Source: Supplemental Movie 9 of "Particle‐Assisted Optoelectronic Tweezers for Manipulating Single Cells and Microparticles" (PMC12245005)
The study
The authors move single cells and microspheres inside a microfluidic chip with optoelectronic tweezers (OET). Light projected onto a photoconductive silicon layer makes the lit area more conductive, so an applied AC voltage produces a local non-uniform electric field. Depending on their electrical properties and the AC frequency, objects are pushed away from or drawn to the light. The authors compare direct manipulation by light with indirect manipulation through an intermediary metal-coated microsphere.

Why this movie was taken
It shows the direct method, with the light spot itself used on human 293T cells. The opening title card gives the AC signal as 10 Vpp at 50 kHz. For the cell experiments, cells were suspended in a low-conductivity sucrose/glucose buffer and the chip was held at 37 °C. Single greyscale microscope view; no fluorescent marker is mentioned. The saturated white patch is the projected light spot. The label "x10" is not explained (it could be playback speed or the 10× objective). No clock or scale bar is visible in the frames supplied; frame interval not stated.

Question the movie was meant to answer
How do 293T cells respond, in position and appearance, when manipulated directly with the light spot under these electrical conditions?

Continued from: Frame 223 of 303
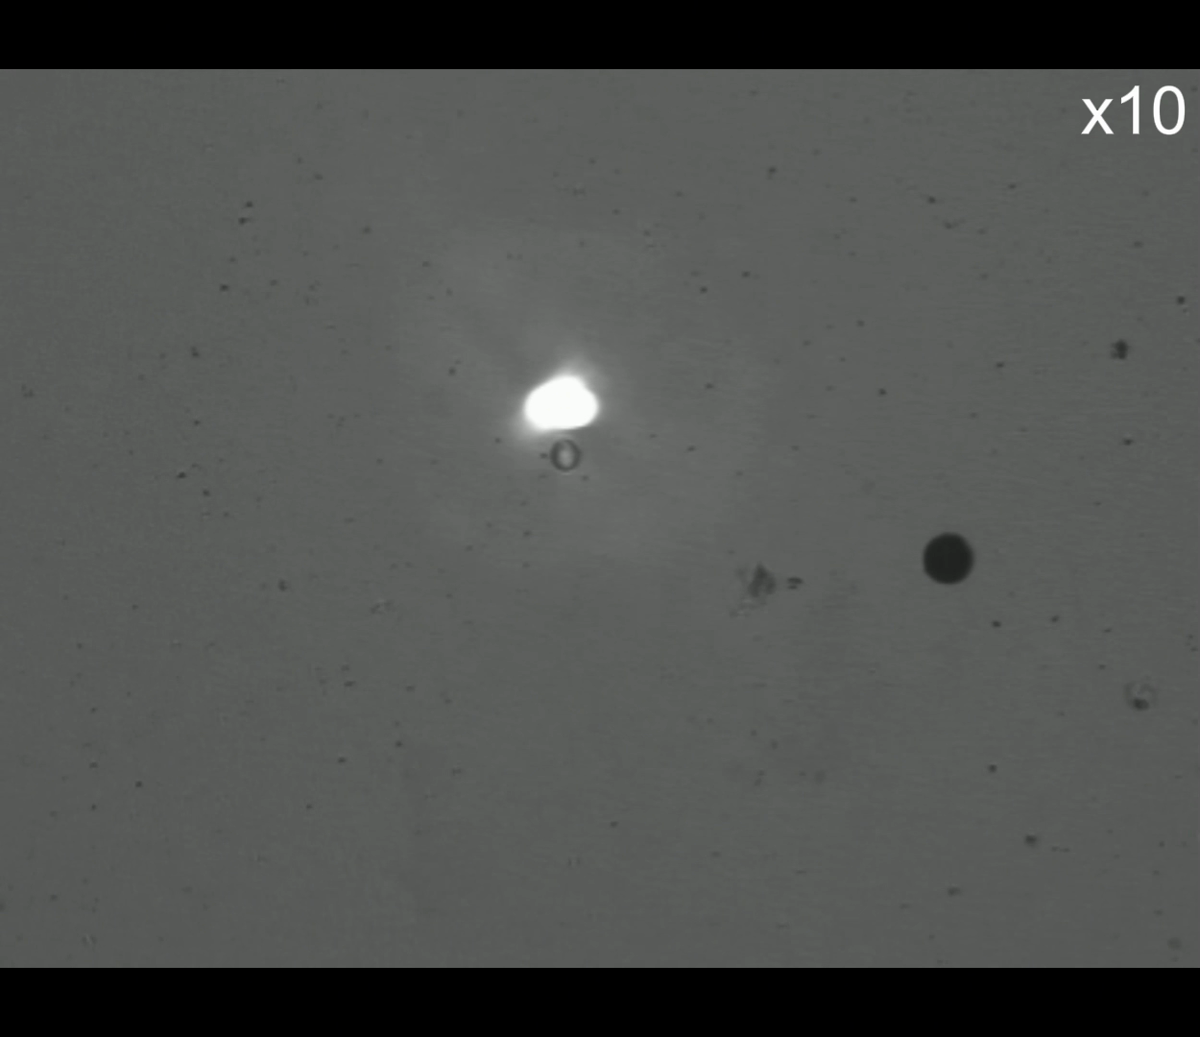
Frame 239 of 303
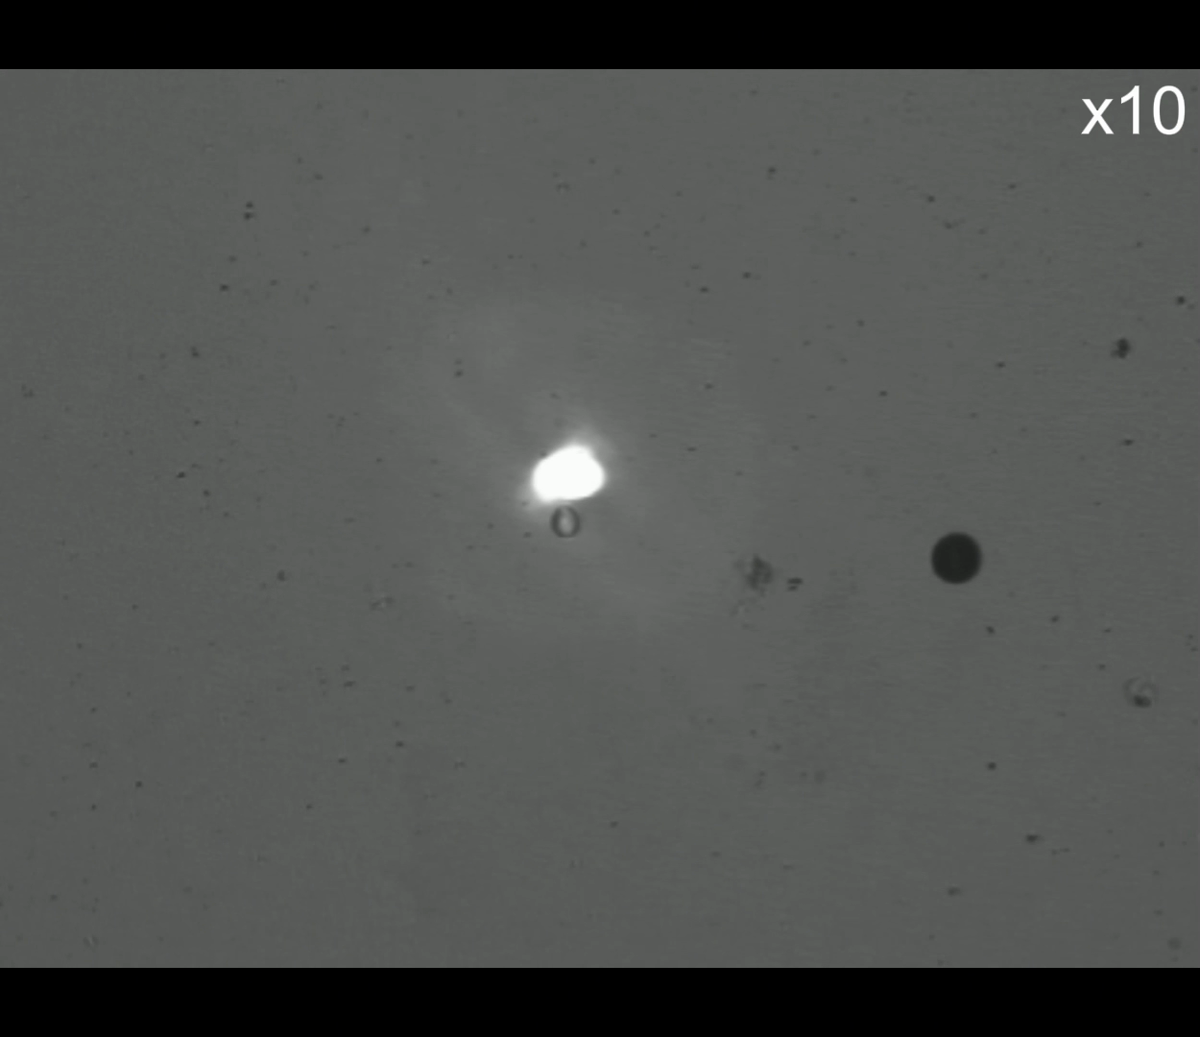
The 293T cell is still driven ahead of the light, covering just over two of its own diameters almost straight at an even pace. The gap first widens slightly from about a third of a diameter, then shrinks to about a fifth as the spot catches up. Because the cell's speed barely changes, this again looks like repulsion and drag in rough balance, though pushes averaged over time or local flow could also smooth its pace. The light drifts slightly to one flank, but the cell does not visibly veer, so this small offset adds little evidence for dielectrophoresis.

The membrane has probably now spent a long run under close-range loading. The bright centre remains a slim band pointing roughly toward the light. This could reflect glare refracted through the cell, its orientation, or mild stretching by the field, but the outline is not clearly elongated. With the dark rim complete and no swelling or fading, gross lysis is still not visible; slow leakage remains possible.

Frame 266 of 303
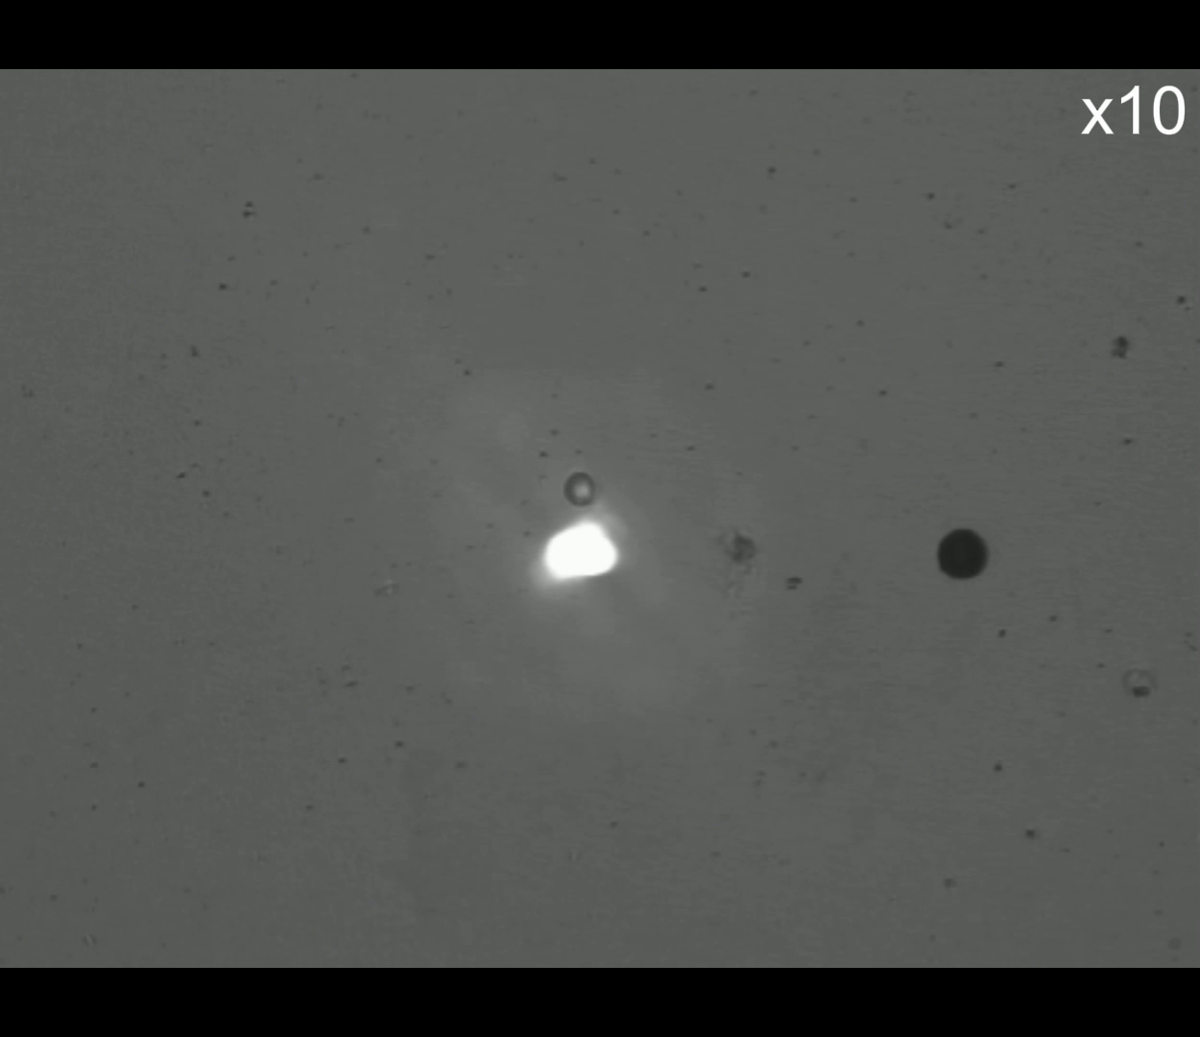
The 293T cell's response to the light changes sign: repulsion gives way to attraction. At first it still retreats at its usual pace. Then, with the light at its rim and still advancing, it stops and turns around; its outer edge moves nearly half a diameter toward the light at about its former speed until it vanishes under the glare. It is therefore drawn in, not simply overtaken. The light then backs up and carries the hidden cell along, and when the spot withdraws the cell emerges on the other side, about two and a half of its own diameters back along its path. Negative dielectrophoresis cannot pull a cell in. Pores shunting current through the bilayer would expose the ion-rich interior to the field, making the cell polarise more than the buffer and feel positive dielectrophoresis. The timing, at close contact, fits that, but inward local flow, which might also explain the smudge's creep toward the light, or a change in the cell's height remains possible.

The bilayer has probably just endured its strongest and longest loading. The cell emerges rounder, with a thicker dark rim, a small centre that is still bright, and an outline slightly wider, by 5 to 10 per cent, than at any time in the herding. That could be the first water uptake through a leaky membrane, or a small focus change. Permeabilisation is likely; lysis is not shown.

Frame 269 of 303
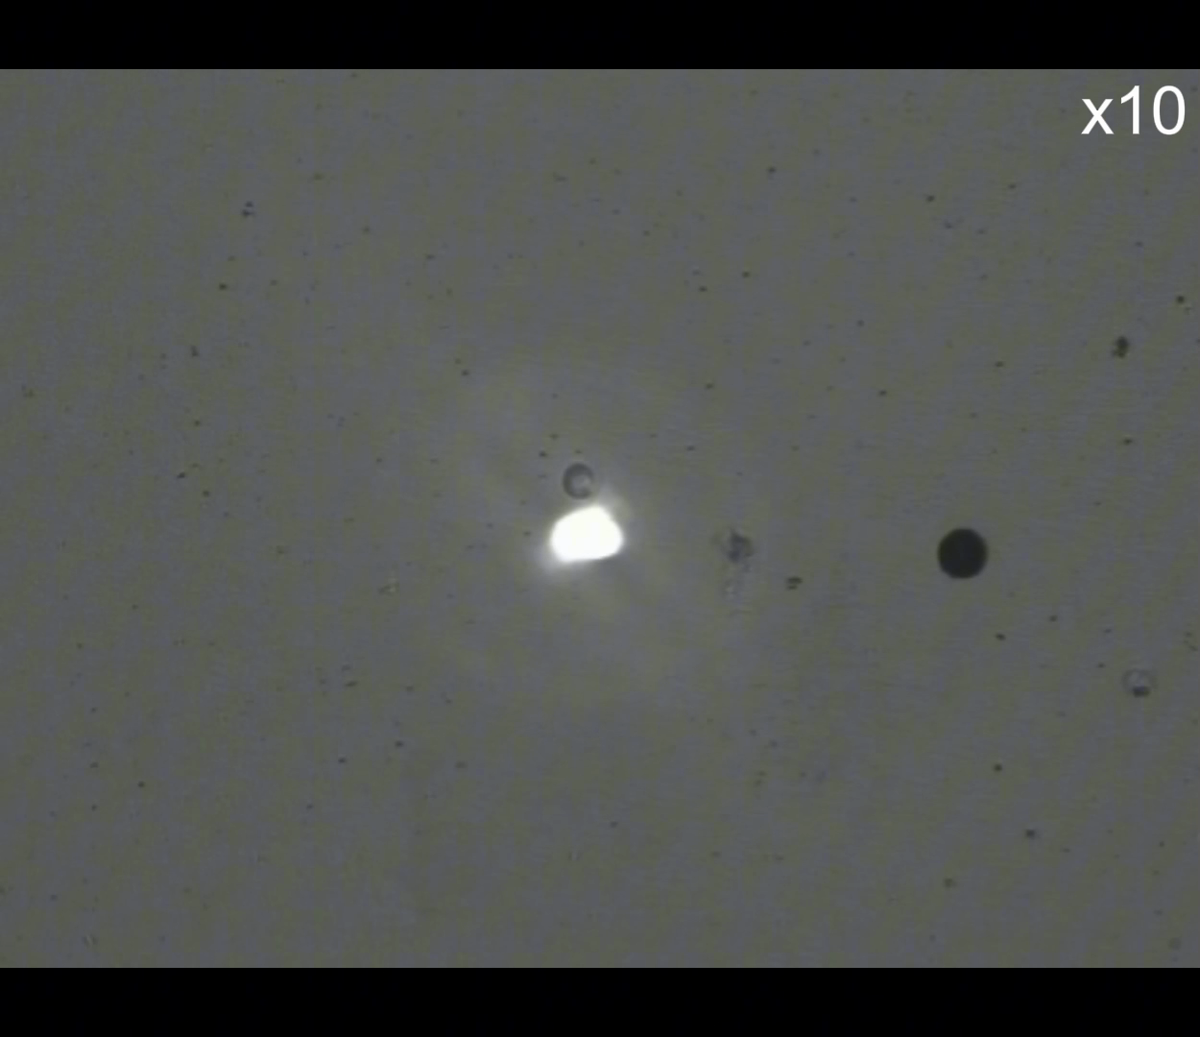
The 293T cell is losing its refractile centre, probably because its membrane has become leaky. The bright centre fades to grey within a step or two, while the light is backing off and the rest of the image is unchanged, so neither glare nor image quality explains the onset. By the end the centre is only slightly brighter than the buffer, and the outline stays nearly a tenth wider than during herding. An interior diluted by water, or emptied of small solutes, would bend light less and could look like this. A tilt or a change in the cell's height could also shift the contrast. At the last step the whole image is coarser and glare reaches the flank facing the light, so the extra paling seen there counts for little.

The cell also edges away from the light again, by about a quarter of its own diameter, both while the spot backs off and when it then jumps forward to about a third of a diameter from the rim. The attraction was therefore temporary. That fits a porated cell whose ions run down into the ion-poor buffer: once its interior no longer conducts better than the buffer, positive dielectrophoresis fades. Resealing of the pores would also restore repulsion, and local flow remains possible.

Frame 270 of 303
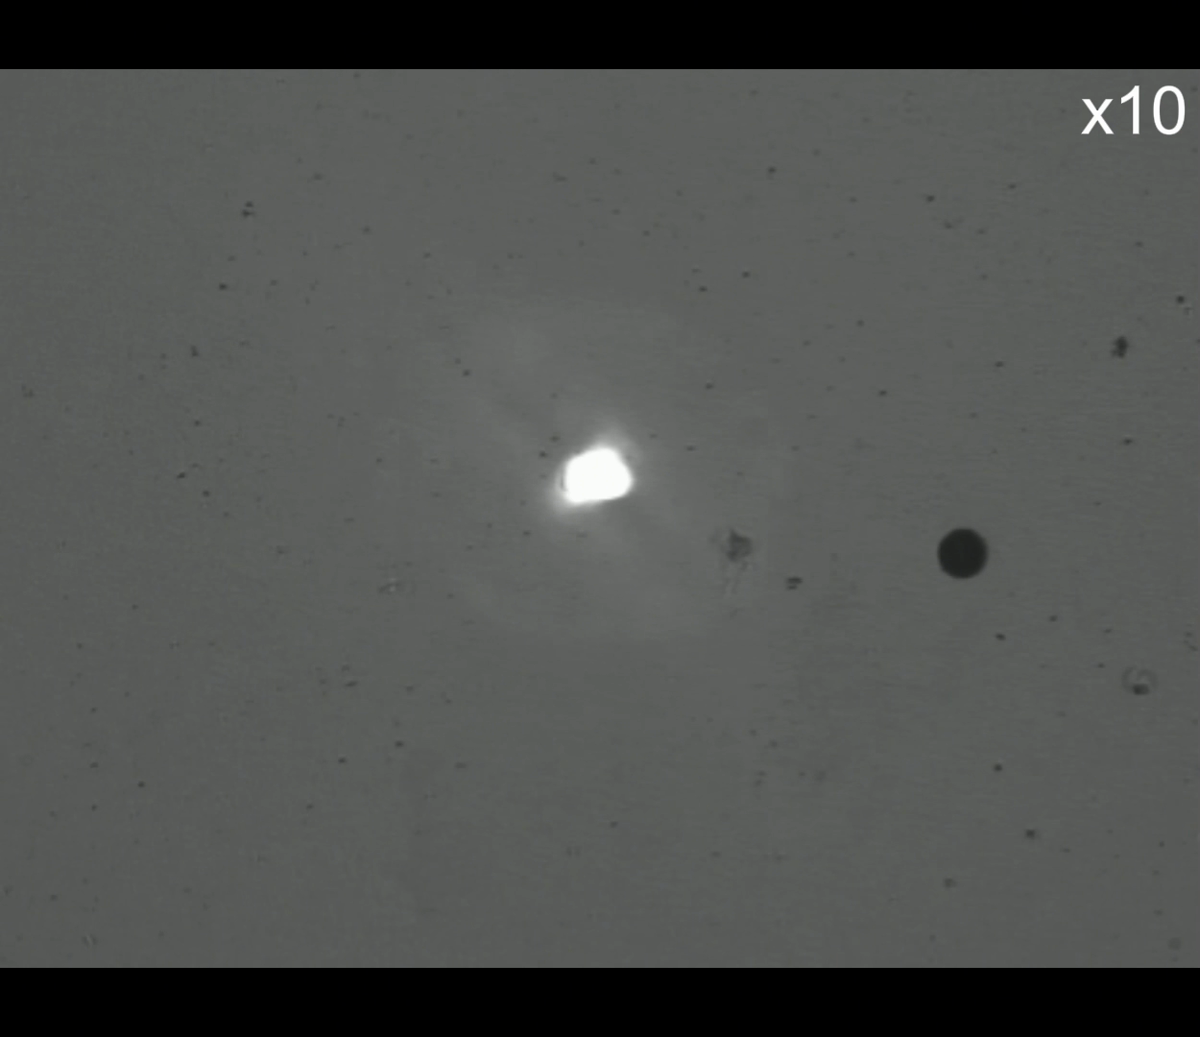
The 293T cell has been overrun by the light before repulsion could move it clear. In one step the spot jumps forward by nearly two cell diameters, onto the place where the cell sat. A thin dark arc at the spot's flank lies almost exactly where the cell's outer edge was, so it is probably the exposed rim of a cell that has barely moved. Viscous drag limits how fast negative dielectrophoresis can push the cell, so a jump this abrupt leaves it in the most conductive, highest-field region for a second time.

Much of the bilayer is now probably under heavy voltage load again, on a membrane that was probably already leaky. The glare hides the cell's interior, so its disappearance is not lysis. The cell's width and contrast once the light moves off will show whether the earlier fading and slight widening reverse or go further.

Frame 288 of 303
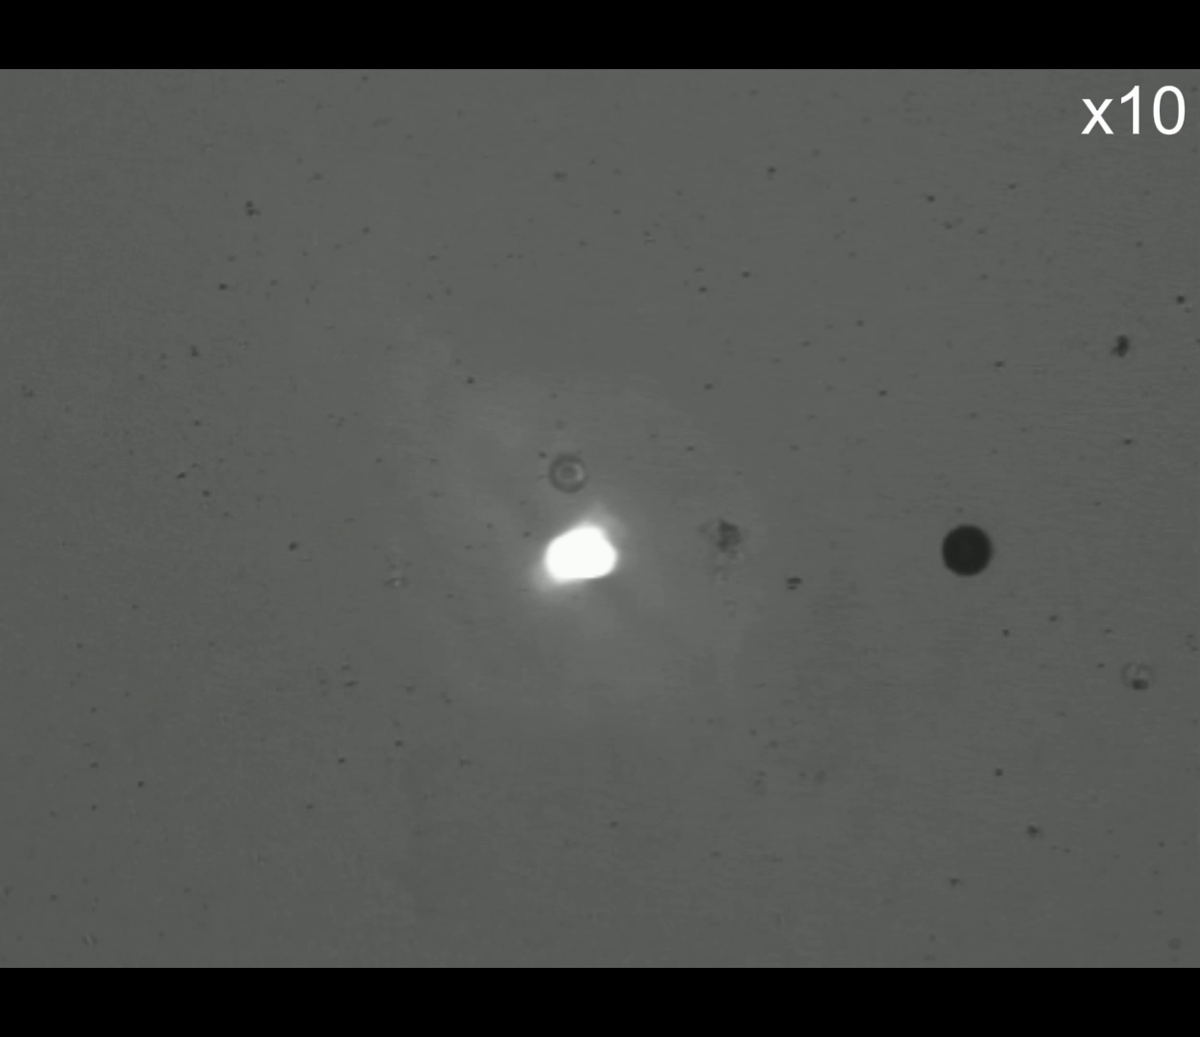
The 293T cell is swelling and losing contrast, the clearest sign so far that its membrane barrier has failed. When the light first moves off, the outline is already nearly a fifth wider than during herding, and after the light has covered the cell a second time it is about a quarter wider. If the cell is a sphere, its volume has roughly doubled. Meanwhile the rim pales to a little over half its former strength, and the centre turns from bright to grey to darker than the buffer, leaving a ring with a small central point. The microsphere keeps its size and sharp edge, so the whole view has not gone out of focus, although the cell alone could have changed height. In other work, pores that pass small solutes but trap large ones make cells swell (PMC3720895), and red cells lysed on a light-patterned silicon chip swell before leaving a ghost (PMC4441254).

The cell has also largely stopped responding to the light. With the spot almost touching its rim it shifts by under a tenth of a diameter in several steps, where similar proximity earlier drove it steadily away. When the light passes right over it and leaves on the far side, it is neither pushed ahead nor carried along. The microsphere still edges away, so the field is probably on. A cell whose interior has equilibrated with the buffer would polarise little; sticking to the chip could also hold it. The outline has not burst, and no viability dye reports death.

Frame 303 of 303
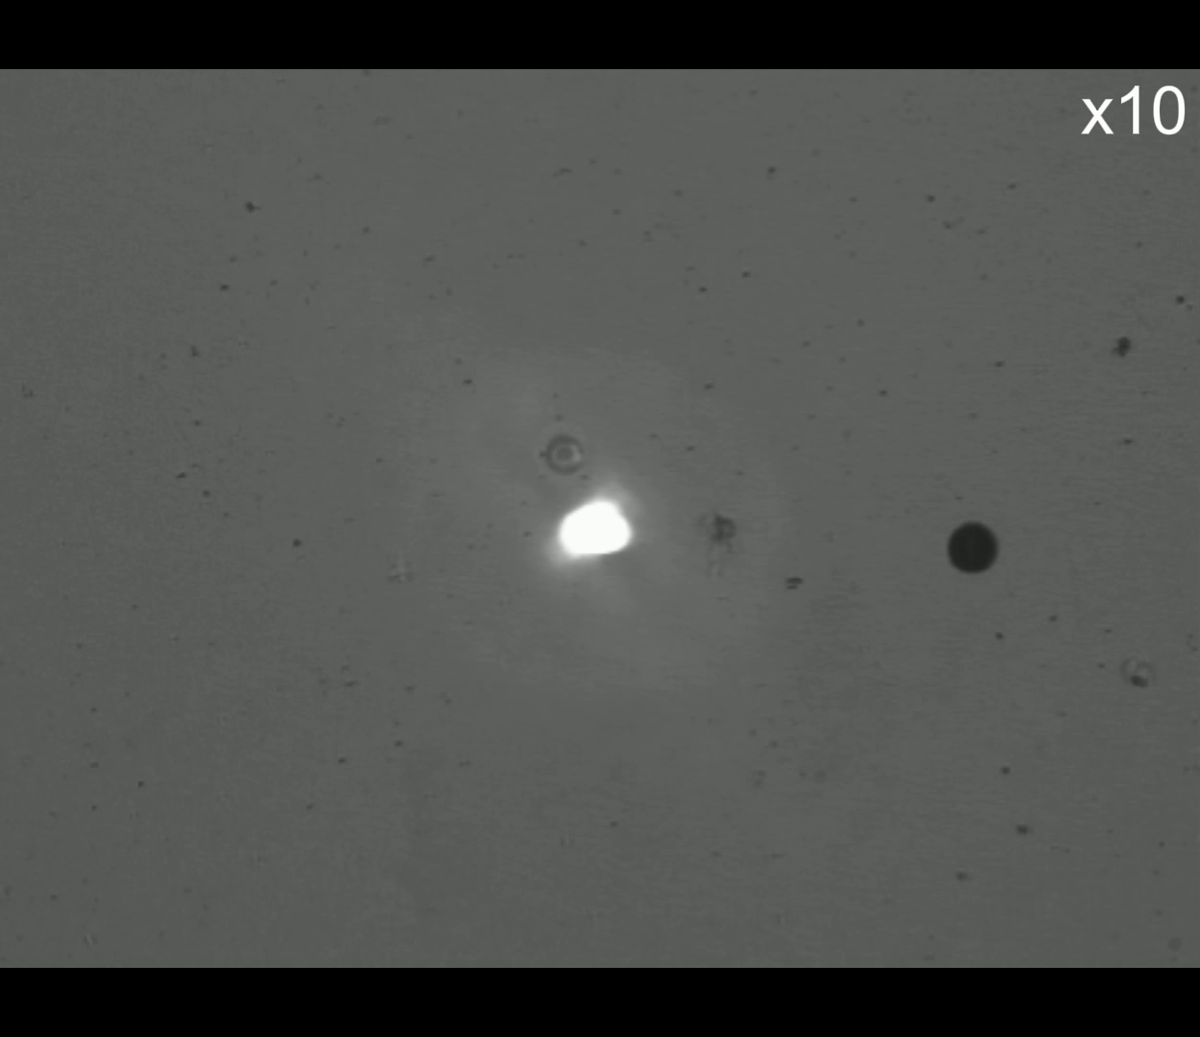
The 293T cell is still repelled, but weakly, and its swollen state persists. It creeps about half its own diameter away from the light in small steps, passing specks that stay put, even while the light barely moves. The spot now stands about one to one and a third diameters off, farther than in the steady herding, so part of the slowness is simply distance. Even so, it moves at only about half the pace it showed at a similar gap when the light first approached. A larger cell should feel more force, so its polarisation difference from the buffer has probably shrunk, as expected after ions leak out. The movement rules out firm sticking, though partial adhesion or a different height could slow it.

The outline holds at about a quarter wider than during herding, with no further clear growth, and the flat grey interior, ring-like rim and small central point remain with the light well clear, so glare is not the cause. Unlike the look after the first close contact, this has not recovered. That fits lasting permeabilisation with colloid-osmotic swelling that has slowed or stopped, perhaps because solutes have evened out or the membrane is stretched to its limit. The outline has not burst and no contents are seen escaping, so the card's "cell lysis" is best read here as loss of barrier function. This unlabelled movie cannot confirm death.

